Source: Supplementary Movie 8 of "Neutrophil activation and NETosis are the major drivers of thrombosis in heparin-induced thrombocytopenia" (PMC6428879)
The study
Heparin-induced thrombocytopenia (HIT) is an immune reaction in which patient IgG binds complexes of heparin and platelet factor 4 (PF4). The authors test how human neutrophils respond to these immune complexes, including whether they release DNA as extracellular traps, with or without platelets.

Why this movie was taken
It belongs to the live confocal imaging of purified human neutrophils kept in static conditions (no flow). The label reads "Neutrophils + normal IgG"; from the text, this is the control in which cells receive IgG from healthy people plus PF4 and heparin, apparently without added platelets. Blue is Hoechst (total DNA). Green is Sytox Green (extracellular DNA). Red is not explained for this movie; it is probably a CellTracker dye labelling the neutrophils. Single panel. The paper describes such imaging as lasting over 5 h, but no clock, frame interval or scale bar is visible in the frames supplied.

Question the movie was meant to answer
How do neutrophils and their DNA signals behave over time with normal IgG, PF4 and heparin?

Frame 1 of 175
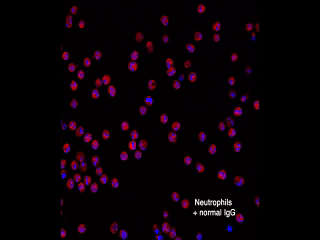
The cells are human neutrophils, short-lived white cells with a multilobed nucleus and a cytoplasm packed with granules. In HIT, patient IgG binds PF4-heparin complexes, and the clustered Fc tails can engage the neutrophil receptor FcγRIIa. In other work, strong activation can lead to NETosis: the chromatin decondenses, the nuclear envelope and plasma membrane break, and DNA spills out as a trap. Normal IgG should contain little antibody against PF4-heparin, so this control asks what neutrophils do without that trigger, when settling, contact with the surface and ageing could still activate or kill them.

At the start the population looks resting and intact. Most cells are rounded and lie singly or in loose groups, with few signs of the elongated, polarised shape of crawling neutrophils. Hoechst sits in compact patches within each cell, consistent with condensed, lobed nuclei, and the probable CellTracker dye is still held in the cytoplasm. Sytox Green, which cannot cross an intact membrane, gives no evident signal, so there is no sign of exposed DNA. A few bodies have strong Hoechst but little cytoplasmic dye; they may be poorly labelled or dying cells, although the lack of Sytox argues against open membranes.

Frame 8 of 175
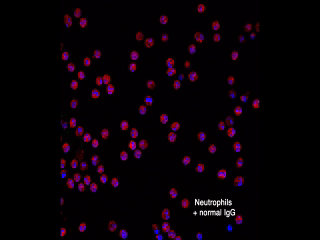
A few neutrophils are now motile while most stay in place. One enters from the edge of the field, passes close to a large cell with an off-centre nucleus, and ends beside it several cell diameters from where it began. A dimmer cell also travels well away from its starting place. Neighbours barely shift, so flow or stage drift is unlikely; probably these cells are crawling by actin-driven movement, although they remain fairly round. In other work, glass or protein-coated surfaces can prompt such movement without immune complexes, so it need not reflect FcγRIIa signalling.

Hoechst patches rearrange but stay compact, consistent with lobes shifting within mobile cytoplasm rather than chromatin decondensing. A small profile near the lower cluster becomes a full cell, probably by settling or spreading into the optical section. In the crowded group, one already dim cell fades stepwise, losing about half its dye and most of its little Hoechst, and leaves a grainy remnant in place. As it does so, a loose scatter of very faint Sytox specks appears nearby, reaching several cell diameters from it. The coincidence suggests that this cell lysed and shed fragments, but the specks are near the detection limit and no DNA mass forms, so DNA release is not established.

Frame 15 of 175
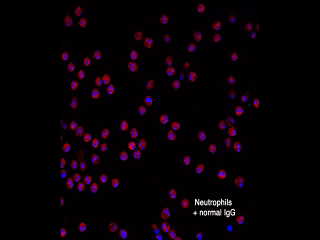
Crawling continues in a small minority of neutrophils, and some now take the polarised shape of actin-driven migration. One cell leaves the lower cluster and stops about three diameters away, beneath the chain of neighbours. Near the opposite edge, another passes a stationary neighbour and becomes narrow and elongated, while a dim, Hoechst-bearing cell moves away from its former neighbour. One otherwise stationary cell also grows a tapered projection, probably a protrusion or a trailing tail. The moves appear as jumps after nearly identical frames, so speed cannot be judged. Most neighbours stay put, which again argues for self-driven movement.

Nuclear Hoechst remains compact as the lobes rearrange, so nothing suggests NETosis. The faint Sytox specks seen earlier are gone and a single tiny one appears beside another cell, perhaps debris or noise. The ghostly cell in the crowded group keeps only its grainy dye, without Sytox; a lost focal plane or a leftover remnant both remain possible.

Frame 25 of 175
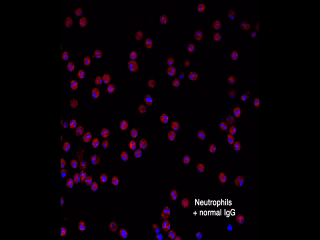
The few active neutrophils go through short cycles of protrusion, retraction and relocation, while most of the population holds its position and shape. The cell with the tapered projection first stretches, with Hoechst at one end, then rounds up and dims, so its projection was transient. The narrow crawler rounds up and shifts to touch a neighbour, as if pausing after a migratory step. In the lower cluster, one cell moves about a diameter into the gap between its neighbours, a local rearrangement that probably reflects actin-driven crawling.

The rounded cell and another near a strongly Hoechst-positive neighbour now show little Hoechst. Their nuclei may have moved out of the optical section; chromatin release is unsupported, because Hoechst does not spread and Sytox stays absent. The earlier Sytox speck has vanished. The granular remnant in the crowded group persists in place, which favours an adherent leftover over a crawling cell. Intact neutrophils therefore still dominate, with no NETosis evident.

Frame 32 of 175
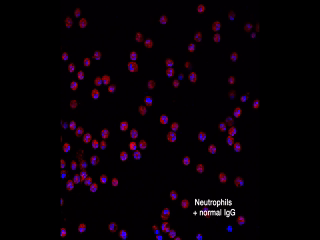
The neutrophils remain a largely resting, intact population, with changes mostly confined to how cells sit and how their nuclei lie within them. The elongated cell near the edge retracts into a rounder profile and regains a clear Hoechst patch, another sign that polarisation here is brief and reversible. A dim cell appears at the lower border, then a similar profile lies several diameters inside the field; this is probably one crawler entering, though the gap between frames leaves the link uncertain. Nearly all other cells shift together by a fraction of a diameter, which is stage drift rather than migration.

Hoechst lobes change arrangement in many cells and fade in one while a clear patch appears in the cell beside the granular remnant. These opposite changes, without swelling or spreading of the DNA, fit nuclei turning through the optical section rather than decondensing. The remnant itself persists without Sytox, so even this probable dead cell shows no exposed DNA, and nothing yet indicates NETosis.

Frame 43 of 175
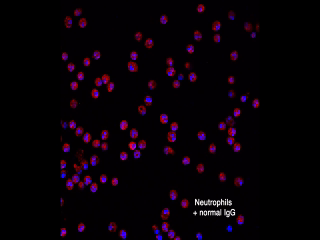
A small subset of neutrophils is now clearly migratory, while most of the population stays rounded in place. The dim cell that probably entered from the lower border becomes elongated and crosses roughly eight cell diameters, finishing just below a pair of stationary neighbours. Its heading stays fairly steady and its Hoechst patch sits toward the leading side, with a dye-rich part trailing, probably a contractile uropod. This makes actin-driven crawling more likely than drift. Nothing here shows what stimulates it.

In the crowded group, a round cell beside the granular remnant becomes ragged and shifts its Hoechst toward its lower side. It may be polarising or beginning to break up, but without Sytox its membrane is probably still closed. Elsewhere, one nucleus takes a ring-like arrangement, as lobes can when viewed on end, and the dim cell that had lost Hoechst regains a patch and now shows a small dark hole, perhaps a vacuole. Chromatin stays compact, so NETosis remains unsupported.

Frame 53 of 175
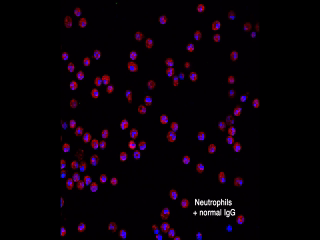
The crawling neutrophil keeps migrating, so its polarity is sustained rather than a brief twitch. It covers about eight more cell diameters, squeezes past a stationary neighbour, then turns into open space. Hoechst stays ahead of a dye-rich tail throughout, and the tail swings round behind the new heading. This fits Rho-driven myosin contraction at a uropod; any thin actin-rich front is not resolved. With neighbours still in place, the turn also argues against flow.

Other neutrophils polarise more modestly. One below a small cluster lengthens and then rounds up, while one beside a Hoechst-rich, dye-poor body stays narrow.

The ragged cell in the crowded group has become rounder with a compact nucleus, so shape change now looks likelier than the break-up I considered. A faint Sytox speck persists beside a dim cell and another appears away from cells, probably debris; neither spreads, so NETosis remains unsupported.

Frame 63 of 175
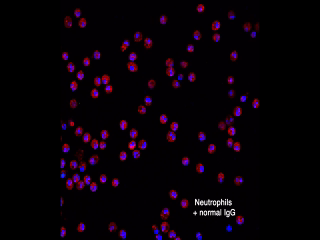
The crawling neutrophil keeps its front-rear polarity but brakes sharply. It covers about six cell diameters in all: more than half come in the first step, the fastest seen so far, and then each step shortens to well under one diameter as it passes a stationary pair and veers toward a dim neighbour. Its compact Hoechst stays ahead of the dye-rich tail, which swings behind the new heading. Steering by reorienting an existing uropod, without rounding up first, probably reflects a stable actin-myosin axis, which here outlasts the loss of speed. The narrow cell beside the Hoechst-rich, dye-poor body instead rounds up early and stays put, its nucleus again central, so its polarisation was transient.

Near the field edge, a formerly full cell shrinks to a small dye-rich profile with almost no Hoechst. It may have crawled or lifted out of the optical section, leaving only part of itself in view; fragmentation is possible, but no Sytox marks exposed DNA.

One Sytox speck persists beside a dim cell while another, away from any nucleus, comes and goes. Neither grows into a trap, so motility in this control is still proceeding without visible NETosis.

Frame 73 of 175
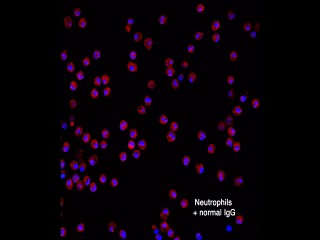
The crawling neutrophil stays polarised and keeps to its new slow pace, covering two to three cell diameters over the whole interval, about what it earlier covered in one step. It edges up beside its dim neighbour, then passes it and heads into open space with slightly longer steps. The slowing began before it reached this neighbour, so contact with it is unlikely to be the cause; changing adhesion or a weaker drive to move are possible, and this movie cannot separate them. Its dye-rich tail draws out into a narrow strand behind the nucleus, and by the end only a thin waist joins them, consistent with a uropod still gripping the surface while the front advances. The neighbour does not respond.

Elsewhere, a cell in a small cluster lengthens, shifts slightly and then becomes rounder, another brief polarisation without sustained crawling. Several stationary cells rearrange their lobes, but Hoechst remains compact.

The Sytox speck beside the dim cell stays tiny. A Hoechst-rich body at the field edge may carry slight Sytox, which could mark a dead, leaky cell, but its DNA stays confined. Motility here still does not lead to visible NETosis.

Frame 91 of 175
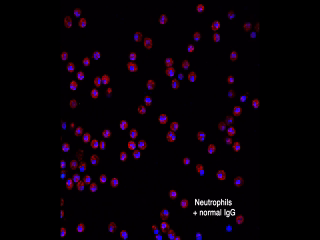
The long-distance crawler keeps its front-rear axis until it leaves the field. Its Hoechst leads, the dye-rich tail shortens and follows, and the cell passes the nearest border well before the interval ends. The thin waist seen earlier did not sever, so the tail was probably a uropod pulled along by contraction.

Another neutrophil, in a group of four, now polarises. It lengthens, its nucleus moves to the end facing away from its neighbours, and it then dwindles to a small dye-rich profile with faint Hoechst. It may be crawling out of the optical section with its tail still in view; fragmentation is possible, but no Sytox marks exposed DNA. A small, dim profile elsewhere widens into a fuller cell, showing that such reductions can reverse. Near the end, another cell pushes its compact nucleus to one edge, perhaps the start of polarisation.

In the lower group, a stationary cell with its nucleus at one pole loses about a fifth of its cytoplasmic dye while its Hoechst holds steady; most cells lose only a few per cent. Its membrane may be starting to leak small molecules, or its cytoplasm may be shifting out of focus. The adherent remnant and tiny Sytox speck persist, and no cell exposes DNA, so NETosis is still not evident.

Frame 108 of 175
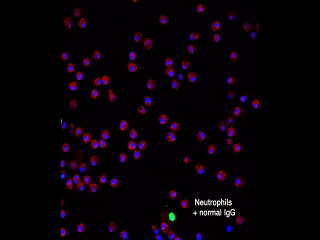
One neutrophil in the lower group now exposes its DNA, the first clear release in this control. It is the cell whose dye dimmed earlier. Its nucleus stays compact at one pole until shortly before the end. Then the cytoplasm is an even fainter ghost, and an intensely Sytox-positive oval about as large as a typical cell lies against its flank. The Hoechst has left the cell body and lies inside this oval, so the nucleus itself has come out through the side and met Sytox outside. In PMA-driven NETosis, chromatin first swells until it fills the cell and only then bursts the membrane (PMC6138659). No such filling is seen here, although it could have happened between images, so an atypical NETosis or necrotic lysis with nuclear extrusion remain possible. The DNA forms a smooth mass rather than strands, as still fluid would allow.

A second Sytox sliver appears earlier at the opposite border and persists, largely outside the field. Meanwhile, the small profile in the group of four lengthens again, favouring motility over fragmentation, and most neutrophils remain intact, so DNA release is rare without HIT IgG.

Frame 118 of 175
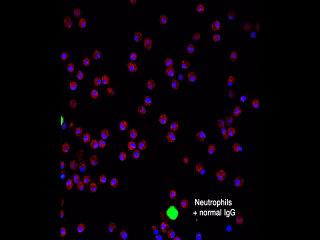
The released chromatin keeps swelling after it leaves its neutrophil, which favours NET-like decondensation over simple leakage of dye into a dead but compact nucleus. The Sytox-positive oval becomes rounder, then enlarges in steps to between two and three times its earlier area, wider than a typical intact neighbour, while the dye-poor ghost stays beside it. Hoechst inside the mass pales as it grows, as expected if the same DNA is spread through a larger volume, though Sytox may also displace or mask Hoechst. Once histones hold DNA less tightly, the charged polymer probably expands by its own repulsion and takes up water; smooth, even growth suits still fluid. Brightening of a saturated signal could exaggerate the spread, and necrosis with late chromatin swelling is still possible. The sliver at the opposite border also widens, so a second DNA mass is probably expanding there, mostly out of view.

Neighbours do not follow: no other cell turns Sytox-positive, so release does not visibly spread. In the group near the far edge, a small dye-rich profile becomes an elongated cell with Hoechst at one end, and another nearby pushes its nucleus to its margin; both probably reflect polarisation.

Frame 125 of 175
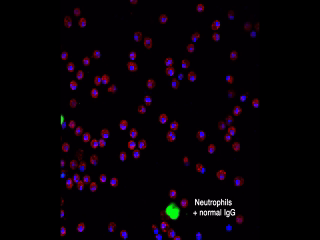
The freed chromatin is loosening unevenly, so the DNA mass no longer swells as one smooth droplet. Its Sytox-positive outline holds until partway through the interval, then becomes lobed: two bright lobes flank a notch, and a fainter cap bulges away from them, adding perhaps a third to its area. The dim cap probably holds less DNA per volume, as if chromatin there has unfolded further while the rest stays dense. That extends the case for NET-like decondensation, though late swelling after necrosis remains possible. The pale ghost stays put, and no neighbour turns Sytox-positive.

Living neutrophils keep changing shape. Near the far edge, the elongated cell shortens against its neighbour and ends rounded just below it, a short crawl. The nearby cell with a marginal nucleus instead loses its Hoechst without gaining Sytox, so its nucleus probably left the optical section. Elsewhere a small profile fills out, and a dim cell regains clear Hoechst, again showing that such fading can reverse.

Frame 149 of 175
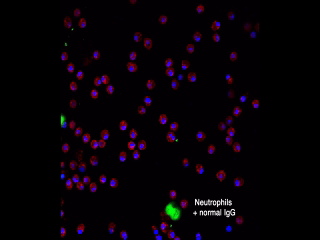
A second visible neutrophil probably lyses near the group of four. It keeps its nucleus and dye until mid-interval, then between two successive images loses nearly all its Hoechst and about two thirds of its dye, leaving a faint ghost. In that same image, some twenty tiny Sytox-positive specks first appear around and above it, within about five cell diameters; they then move away and thin out, until only two or three remain. The shared timing, like that of the specks near the first remnant early on, suggests fragments shed by the dying cell and carried off in the fluid. No large DNA mass stays behind, so most of the nucleus was lost from view, and a cell torn loose amid stray debris is still possible. Just before this, all nuclei look Sytox-tinted in one image, but the tint is gone in the next, so it is an imaging fluctuation rather than mass membrane failure.

The earlier released chromatin scarcely expands further. Its notch widens, its cap dims and its dense lobes become mottled, probably as DNA loosens or disperses; bleaching could contribute.

Nearby, the small elongated neutrophil swings its nucleus around and rounds up in place, confirming reversible polarisation. Most others remain intact.

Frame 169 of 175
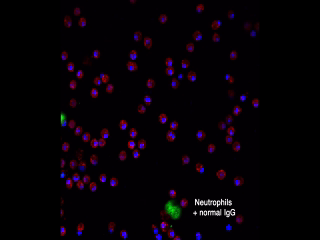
The released chromatin is now thinning within an almost fixed footprint, so its expansion has largely stopped. Its Sytox signal falls by about a third and the two solid lobes become a mottled mesh, with the notch still visible. Bleaching alone is an unlikely cause, because the mass at the field edge, imaged equally often, dims by only about a tenth. More probably DNA is unfolding out of the focal plane, dispersing slowly or being digested, and falling out of saturation makes the internal texture visible. The mass stays cohesive beside its ghost, with no strands pulled out, as expected without flow.

The Sytox specks near the second ghost vanish early and no DNA mass follows. The faint ghost itself stays in place, so that cell's nucleus has left the optical section rather than forming a trap there.

One small neutrophil stretches with its nucleus at one end, then rounds up as Hoechst fades; another rounded cell also loses Hoechst. Neither gains Sytox, so their nuclei probably moved out of focus. No new release is visible, and most neutrophils remain intact.

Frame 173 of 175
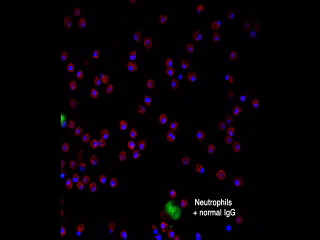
The neutrophils are essentially unchanged over this short interval: cells keep their positions and rounded shapes, Hoechst stays compact, and no further cell turns Sytox-positive. The released chromatin keeps its notched outline beside the ghost. Only its fine mottling shifts slightly, with no clear further dimming, so the DNA appears to remain a cohesive, probably entangled mass rather than dispersing quickly in the still fluid. The mass at the field edge and a tiny Sytox speck below the main mass also persist.

As the movie closes, one clear DNA release and a probable second at the edge stand out among roughly 95 mostly intact cells, along with two faint ghosts of cells that probably lysed without leaving a DNA mass. With normal IgG, PF4 and heparin, neutrophils therefore keep their DNA enclosed with few exceptions, although some crawl or polarise. In other work, about 4% of unstimulated neutrophils become permeable to a DNA dye within three hours (PMC5423591), so losses this rare may be spontaneous NETosis or death during ageing and handling. Sytox alone cannot distinguish them, and this control cannot show what HIT IgG would add.

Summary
Resting neutrophils keep condensed, lobed chromatin behind closed membranes. Sytox Green reports when that barrier fails. Times are frame numbers, because no clock is shown; the 175 frames hold only 51 different images, each repeated three or four times.

At frame 1 nearly all of the roughly 95 cells are rounded and Sytox-negative. A minority then polarise or move. One probably enters by frame 32, crawls with its nucleus ahead of a dye-rich tail, slows sharply after about frame 56, nears the far border by frame 73 and is gone by frame 87. Actin-driven crawling, with myosin pulling in the tail, is the likely mechanism. Most others stay in place.

Between frames 104 and 108, one cell in the lower group loses its compact nucleus through its flank. The DNA, positive for both Hoechst and Sytox, lies beside a dye-poor ghost. It swells two- to threefold by frame 118, becomes lobed by 125, then largely stops expanding. By 173 it is dimmer and mottled but cohesive. It dims much more than a second Sytox-positive mass at the field edge, so bleaching alone does not explain the loss. Two other cells, at about frames 8 and 142, fade to ghosts in the same image in which Sytox specks appear nearby, probably by lysis, but leave no DNA mass. The remaining neutrophils mostly stay intact.

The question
With normal IgG, PF4 and heparin, most neutrophils keep their DNA enclosed to the end. Frames 1, 32 and 73 show compact Hoechst without substantial Sytox. Frames 118 and 173 show one clear release and one probable release at the edge, with no spread to neighbours. The movie therefore answers clearly what most cells do, and shows that extracellular DNA is rare in this field. In the companion movie labelled neutrophils with HIT IgG, about 18 Sytox-positive bodies are already present at frame 1 and about 33 at frame 90, against none in this control at either frame and two here by the end; display settings may differ, but the contrast is large.

It answers only partly why those few cells release DNA. Swelling outside the cell fits NET-like decondensation, but chromatin is not seen to fill the cell before rupture, as it does in PMA-driven NETosis (PMC6138659), and Sytox alone cannot exclude necrosis. The rate per hour is unknown without a clock.

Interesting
Nuclei tend to change from several Hoechst patches to one compact patch: about 78% show a single patch near frame 1 and about 95% by frame 85, with little change after. The patch does not become clearly more off-centre on average. Lobes could be gathering, or condensing in early apoptosis. I am moderately sure of the trend, since focus and coarse resolution could contribute. Z-stacks with annexin V and a caspase-3 reporter would test this.

The releasing cell holds its nucleus at one pole from about frame 15 to 104, but its DNA emerges from the flank, so nuclear position does not simply set where the cortex opens. Between about frames 74 and 92 its cytoplasmic dye falls by a fifth, while the typical cell loses about 5%, so small molecules may leak before the nucleus leaves. With one cell, confidence is low. Faster 3D imaging of membrane, actin and lamin B across many releases, with histone citrullination staining afterward, would test it.

Several Hoechst-rich, dye-poor bodies persist without clear Sytox from frame 1 to 173. They could be apoptotic neutrophils with closed membranes or contaminating lymphocytes. Their persistence is fairly certain, their identity is not. CD66b and CD3/CD19 staining with annexin V would distinguish them.

